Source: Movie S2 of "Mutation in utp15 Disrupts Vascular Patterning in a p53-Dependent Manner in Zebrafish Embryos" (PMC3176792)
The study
The authors study LA1908, a zebrafish mutant line from an ENU mutagenesis screen for genes important for cardiovascular development, and examine how blood vessels form in the trunk and tail of its embryos.

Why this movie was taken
It follows the forming caudal vein plexus, a venous network in the ventral tail, in a live LA1908 mutant embryo; Movie S1 is the wild-type counterpart. The embryo carries Tg(kdrl:GFP), which marks endothelial cells, shown here in greyscale (bright = GFP). There is one panel. Embryos were anaesthetised, embedded on their side in agarose and imaged by confocal microscopy with a 20x water objective; the methods describe z-stack projections, but do not say so for this movie specifically. It covers 25 to 28 hours post fertilization. The frame interval and scale are not given, and no clock or scale bar is seen in the first and last frames. Many frames in the file are repeats. Any arrows are marks added by the authors.

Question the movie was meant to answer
How do endothelial cells along the ventral side of the tail behave in the mutant during this period?

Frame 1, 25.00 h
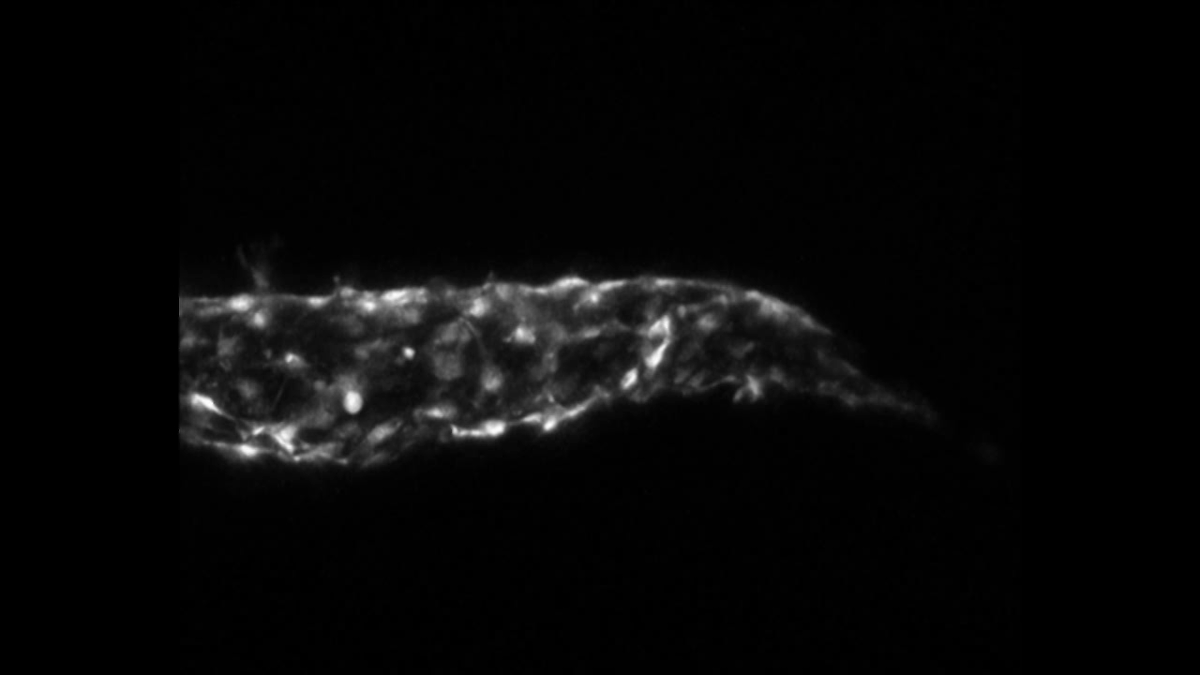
The endothelium of the tail is at the stage when it normally turns a simple axial vein into a network. The caudal artery runs dorsally and sends intersegmental sprouts between the somites, while the vein lies beneath it. In wild-type embryos, from about 24 hours, venous endothelial cells extend filopodia, migrate ventrally and reconnect, enclosing the spaces of the caudal vein plexus; other work shows that Bmp2 signalling regulates this migration [PMC7518251]. The movie asks whether ventral cells in LA1908 can do the same.

The kdrl:GFP-positive endothelium forms a band tapering toward the tail tip. Its dorsal margin probably includes the caudal artery, where a branched, filopodia-bearing process toward the trunk looks like an early intersegmental sprout. Along the ventral margin, elongated cells lie mostly parallel to the body axis in a fairly smooth, uneven chain. Only a small cluster of short projections near the tail tip points ventrally, and no ventral network is evident yet. Rounded GFP-positive cells sit between the margins; the dim ones are probably cell bodies of flattened vein-wall endothelium seen face-on, while brighter ones could be unincorporated endothelial cells, blood-lineage cells retaining GFP, or dying cells. The wild-type counterpart already has ventral sprouts and small enclosed spaces at its first time point, so this margin looks poor in sprouts, but two embryos may differ in exact stage and one frame cannot separate a defect from a late start.

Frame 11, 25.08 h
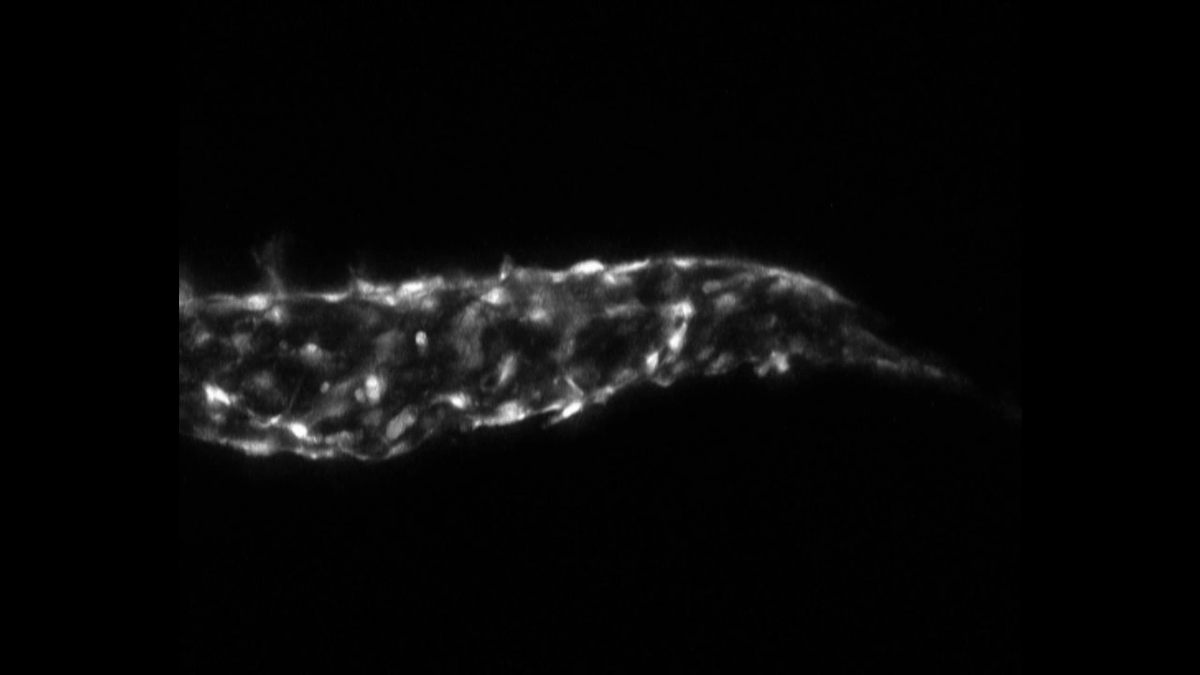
Dorsal sprouting is progressing while the ventral endothelium stays largely aligned with the body axis. Along the presumed caudal artery, the trunkward sprout stands taller and two more posterior points have become clearer, pointed processes. They are probably early intersegmental sprouts, which would mean that endothelial cells in this mutant can still make protrusions. A segment between the two posterior points still lacks a sprout, so initiation is not strictly in order from trunk to tail. In wild type, that dorsal sprouting depends largely on VEGF signalling.

Ventral cells are not inert. In the mid-tail, one elongated cell now has a short, oblique ventral process, and a thin process nearby points back into the tissue. Neither has become a migrating sprout or enclosed a new space, and the cluster near the tail tip looks more compact. Rounded GFP-positive cells have changed shape and position, but their identity remains unclear. The whole tail also shifted through extension, straightening or drift, so shared displacement is not migration. One brief step cannot separate delay from failure.

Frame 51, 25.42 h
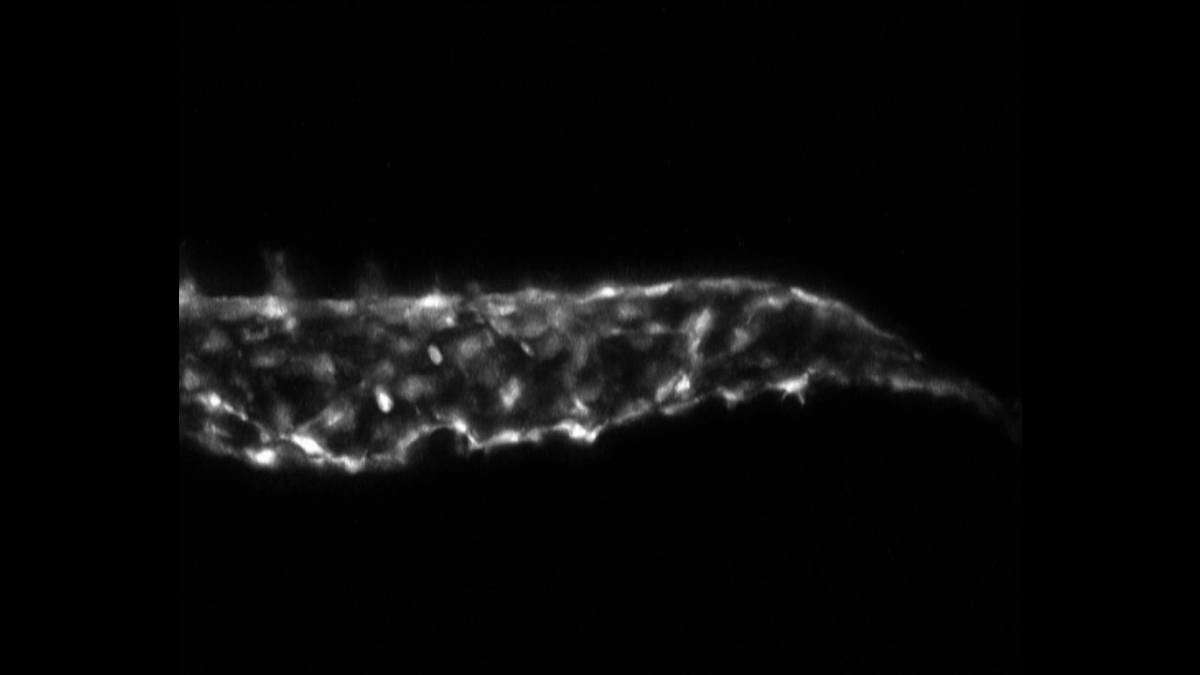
Ventral endothelial cells are making protrusions, but these are not yet becoming migrating sprouts. The mid-tail cell's oblique ventral process stayed extended through about 25.3 h, then shortened or folded back, and by 25.42 h its cell lies within the longitudinal chain with only blunt bumps. Near the tail tip, the cluster now bears a short, forked ventral process. Such turnover suggests active actin-based probing without stable anchorage or forward movement of the cell body; weakened guidance or adhesion could explain this, but so could an early stage of normal sprouting.

Farther toward the trunk, the ventral chain arches dorsally around a dark pocket, with a small spike at its tailward edge. A dim, rounded cell occupied this notch earlier, so the endothelium may be bending around a neighbour. The pocket remains open ventrally, so it is not a plexus loop.

Dorsally, the trunkward sprout persists, and by 25.33 h a thin new sprout had filled the empty segment between the two posterior points. The more posterior sprouts look fainter after the tail shifted, so a change in focus could mimic retraction.

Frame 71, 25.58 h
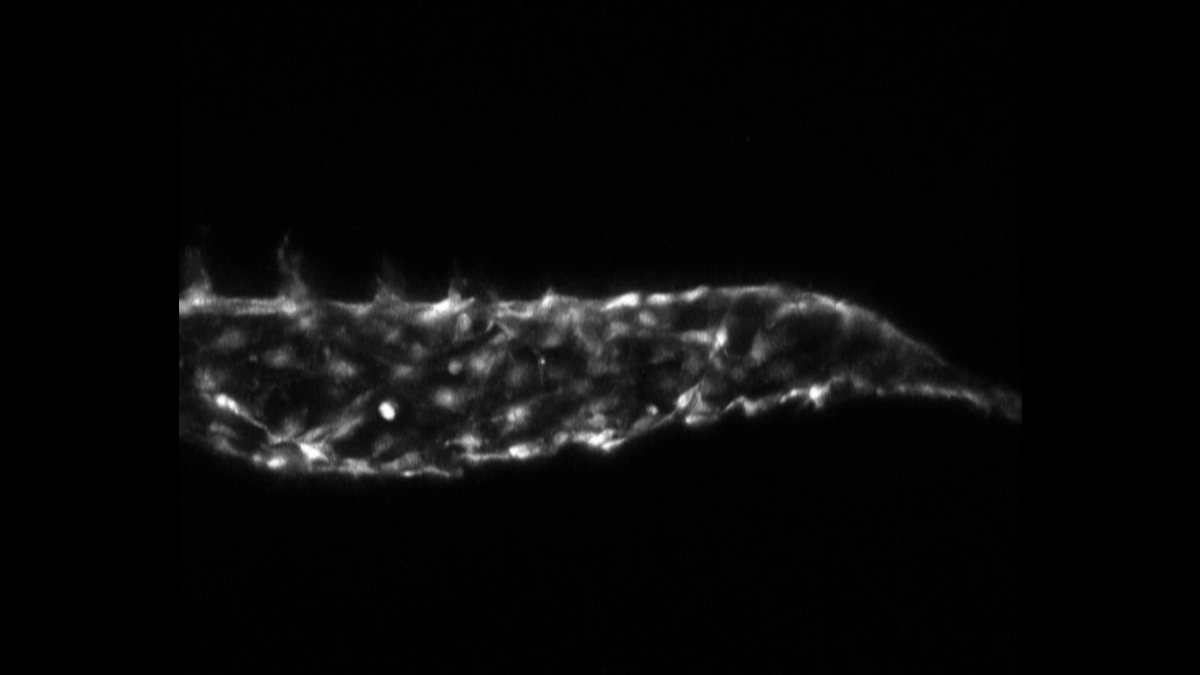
Dorsal angiogenesis advances while ventral endothelial cells keep remodelling along the body axis. Sprouts along the presumed caudal artery now form a clear series, taller toward the trunk and mere points toward the tail. The tallest has gained a thin, wavy tip. The posterior ones are distinct again, so their earlier fading was probably a focus effect rather than retraction.

Ventrally, the dark pocket has lost its arched outline. By 25.50 h the margin had flattened on its trunkward side, and now a thin endothelial extension runs tailward to a small step where it nearly meets or overlaps the next segment. This looks like axial elongation or straightening rather than ventral sprouting, although a focus shift could contribute. No clear loop encloses the space.

A short mid-tail ventral spike appeared by 25.50 h and is gone now, and the forked process near the tail tip has become compact. This strengthens the case for transient probing without sustained advance, but a delayed start remains possible.

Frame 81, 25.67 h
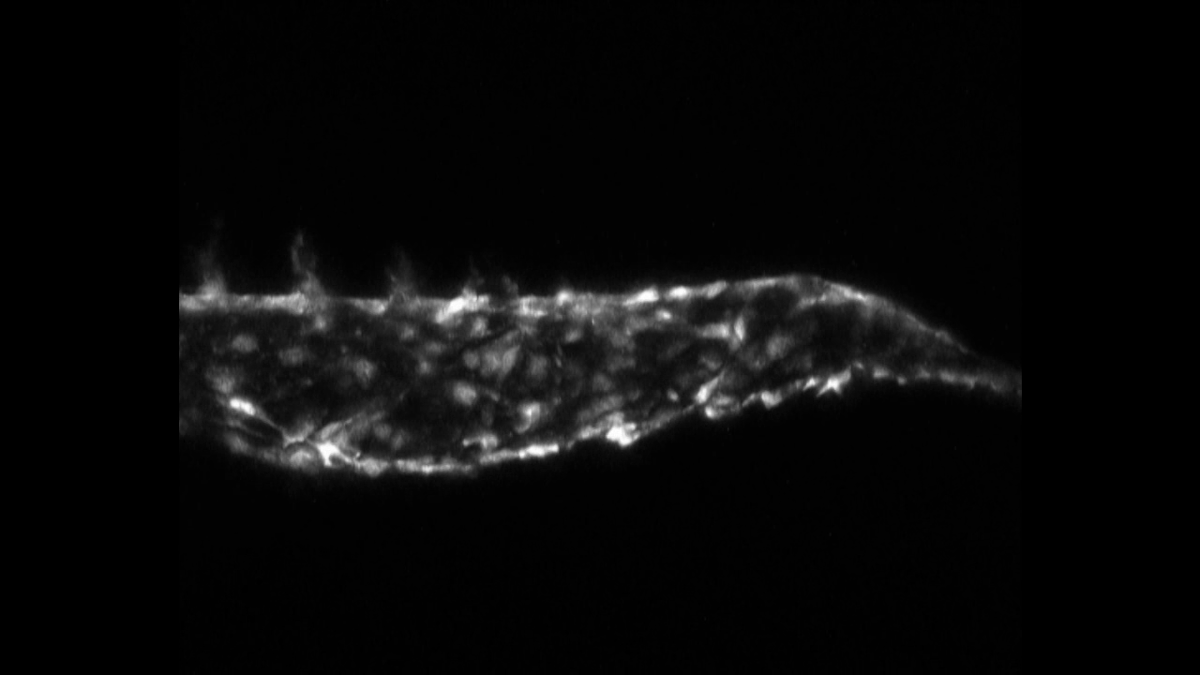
Ventral endothelial cells are consolidating into a continuous axial chain rather than leaving it. The tailward extension and the next segment, previously separated by a small step, now form an almost smooth line. Cells may be aligning or strengthening contacts there, although overlap in the image could also hide a gap. Farther tailward, the mid-tail cell has lost its slender tailward point and become compact with blunt bumps, consistent with protrusion retraction or a change in orientation.

Near the tail tip, the cluster again bears several short, ventrally angled points. Their return shows that protrusive activity persists, so the cells are not simply immobile; what is still missing is sustained advance of a cell body or a new enclosed space.

Dorsal sprouts persist, and another faint process has appeared posterior to the fourth. A very bright rounded cell inside the tail has vanished in one recorded step; it probably moved out of focus or was carried away, and its loss does not establish death.

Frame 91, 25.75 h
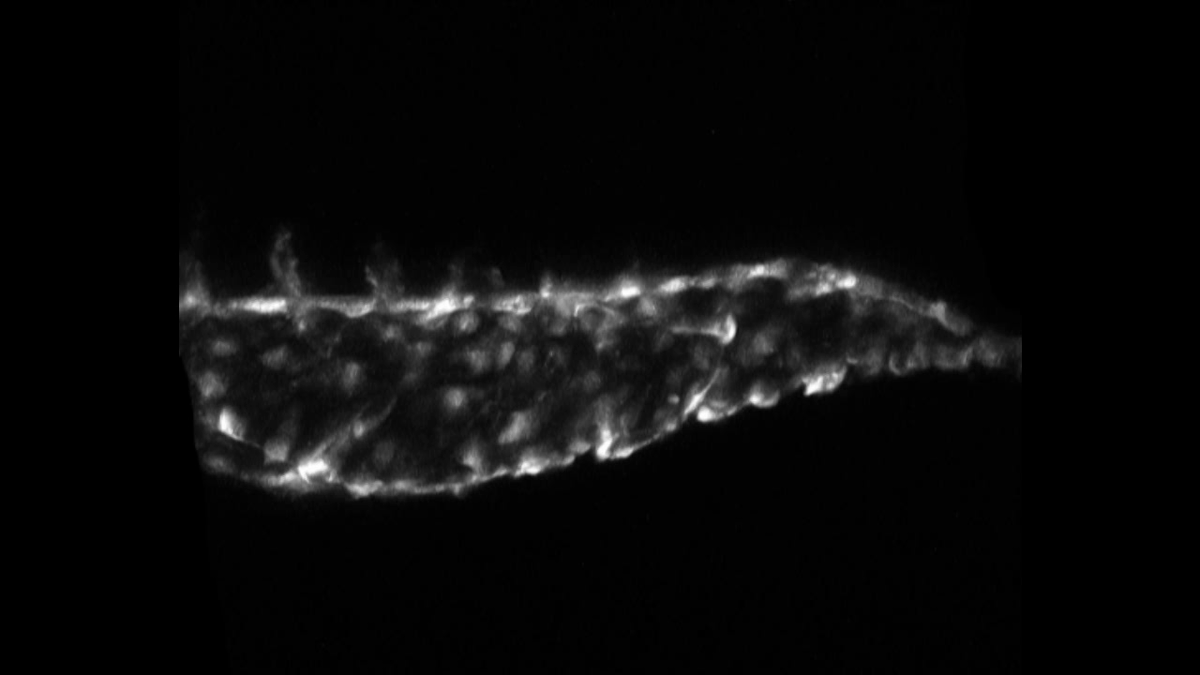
Ventral endothelial cells keep changing shape, but their most conspicuous extensions now point into the tail rather than beyond its ventral margin. In the mid-tail, the compact cell has a blunt dorsal process beside a small notch in the chain. Farther trunkward, a cell that lay just inside the margin now seems to touch it, and an oblique strand reaches dorsally from the bright ventral cell group with a clearer outline. These could be inward protrusions or contacts between endothelial cells, but the tail has shifted and probably changed focal plane, so some may simply have come into view.

Near the tail tip, the ventrally angled points have given way to a blunt, compact cluster, again matching probing without lasting advance. Only small bumps break the ventral chain, with no loop outside it.

Dorsal sprouts persist, the third is better defined, and a short process now rises farther tailward. This continued sprouting argues against a general loss of endothelial protrusion.

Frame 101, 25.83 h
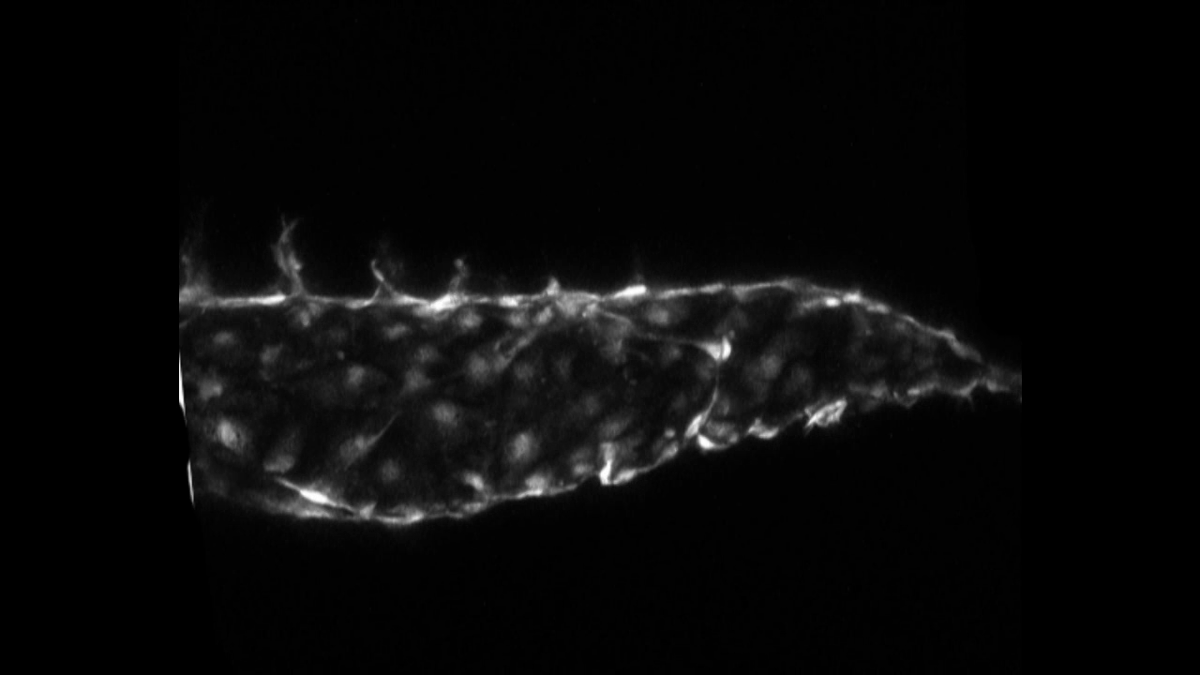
Endothelial cells now appear to bridge the tail internally. A bright cell inside the tail already had a trunkward process, and a spindle-shaped cell at the ventral margin pointed toward it; now one thin strand runs from the dorsal endothelium through the bright cell to the ventral cell. This may be a new or strengthened contact subdividing the vascular space. However, the whole tail sharpened in one recorded step, so a focus change may have revealed an existing link.

The trunkward ventral margin lies farther from the dorsal vessel but remains smooth. The band has widened by about a quarter over two recorded steps, which is probably too abrupt for growth; tilt, or a different set of imaged depths, explains it better than sprouting. Its bright cell group now resolves as a tapered cell along the axis, separate from the oblique strand, weakening the earlier suggestion that they were joined. The mid-tail cluster and cells nearer the tip bear short points, but none encloses a ventral loop.

Dorsally, the tallest sprout has a forked tip and the next two show slender, hooked processes, consistent with continued tip-cell probing.

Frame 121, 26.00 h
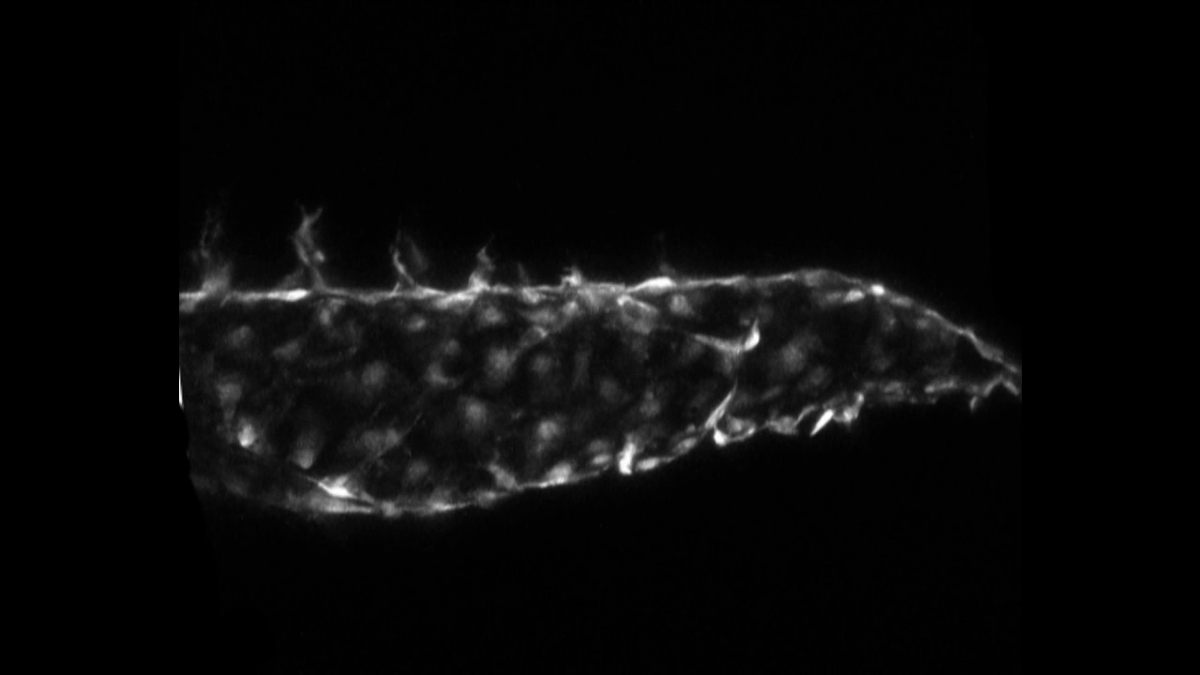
Endothelial cells keep remodelling their contacts inside the tail, and the internal bridge seen at 25.83 h now looks unstable. Its ventral spindle-shaped cell first lengthened toward the bright inner cell while a thin strand still joined them. By 26.00 h that strand is faint or broken, and the inner cell carries a curved dorsal process instead. The link may be thinning as the inner cell retracts or redirects its protrusions, but tail movement and a focus change could also hide it, so a lasting subdivision of the vascular space is not established.

Along the ventral margin, the mid-tail cell briefly extended a hooked process inward, then became compact again. Farther tailward, one cluster put out a pointed ventral spike by 25.92 h that is still present, and small forked points lie near the tip. These cells can protrude, yet none has led a sprout or closed a ventral loop.

Dorsally, the third sprout has become taller and more pointed, so the contrast between dorsal advance and ventral probing widens.

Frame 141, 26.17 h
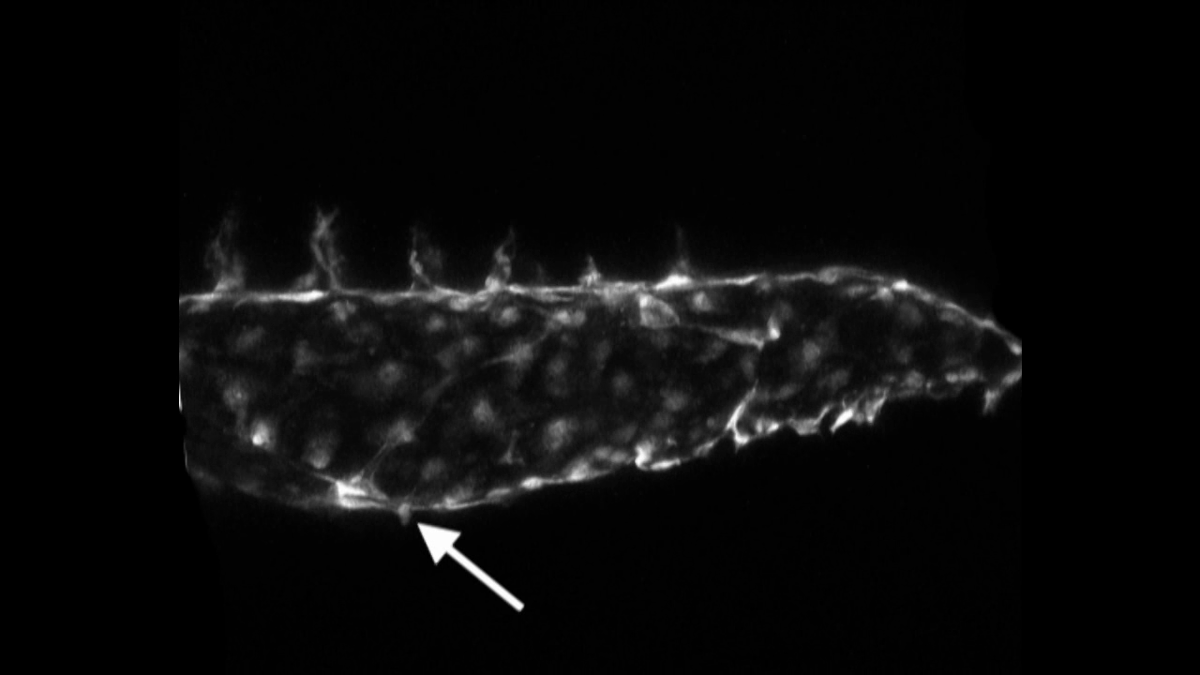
A ventral endothelial cell in the trunkward part of the tail is starting a protrusion beyond the chain. A barely noticeable bump beside the bright tapered cell has become a short, blunt ventral knob, which the authors' arrow now marks. It is probably an early sprout or exploratory bleb; having seen other probes withdraw, we need to know whether it lasts and a cell body follows.

Inside the tail, cells seem to be lining up into an oblique cord. One inner cell extended a process toward the dorsal endothelium by 26.08 h, and a strand now runs on toward the bright ventral group, suggesting they are linking, though a focus change may help reveal it. The earlier bridge nearer the tip still has a faint gap.

In the mid-tail, a cell with an inward process has apparently flattened into the chain. Short ventral points persist toward the tip without a loop, while the posterior dorsal sprouts become taller and clearer.

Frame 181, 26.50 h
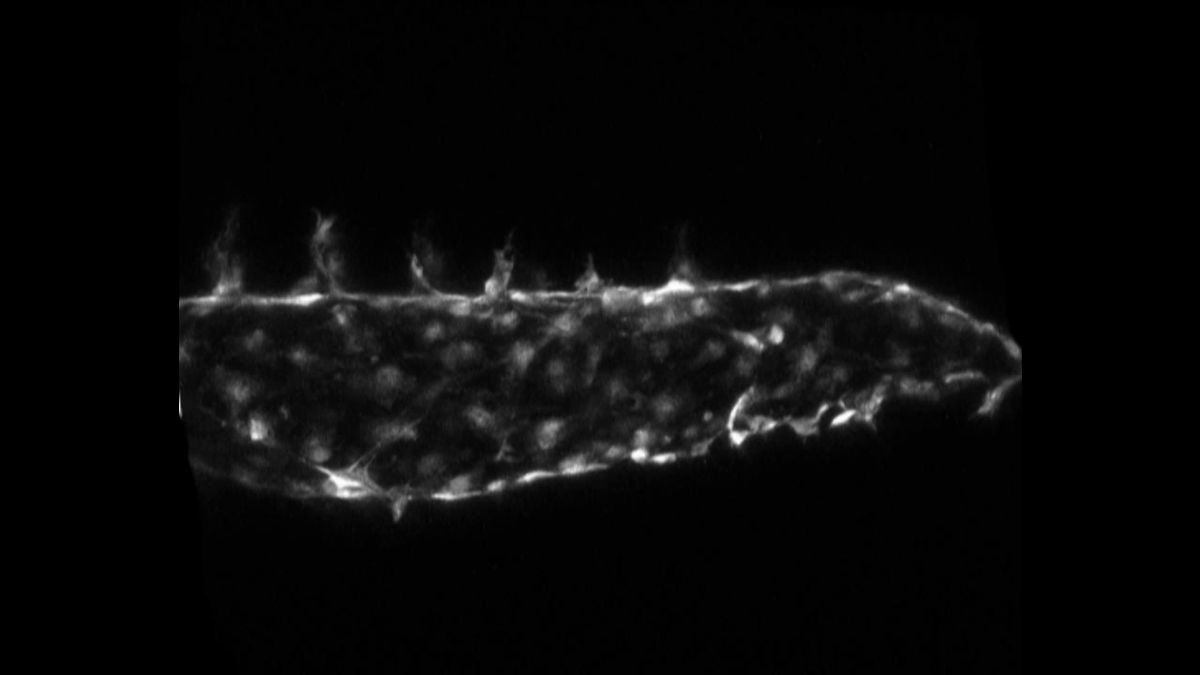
The ventral endothelial protrusion has lasted and grown, making it the best candidate so far for a real sprout. In one recorded step its blunt knob became a brighter, tapered ventral process, with thin strands at its base running back into the chain and inward. That shape fits a cell polarising ventrally better than a bleb, which would usually round up and retract. Its base is still in the chain and it has met no neighbour, so migration and loop formation remain unproven.

Just tailward, the chain resolves into flattened, bright segments separated by dim stretches. Cells may be thinning or loosening their contacts, though a focus change could also dim the links. The mid-tail cell has lost its bump and lies flat along the axis.

Inside the tail, the bright cell's long trunkward process is reduced to a stub and the gap to the ventral spindle cell persists, further weakening the bridge as a lasting connection. At the tip, a ventral process has lengthened. Dorsal sprouts persist with little net growth.

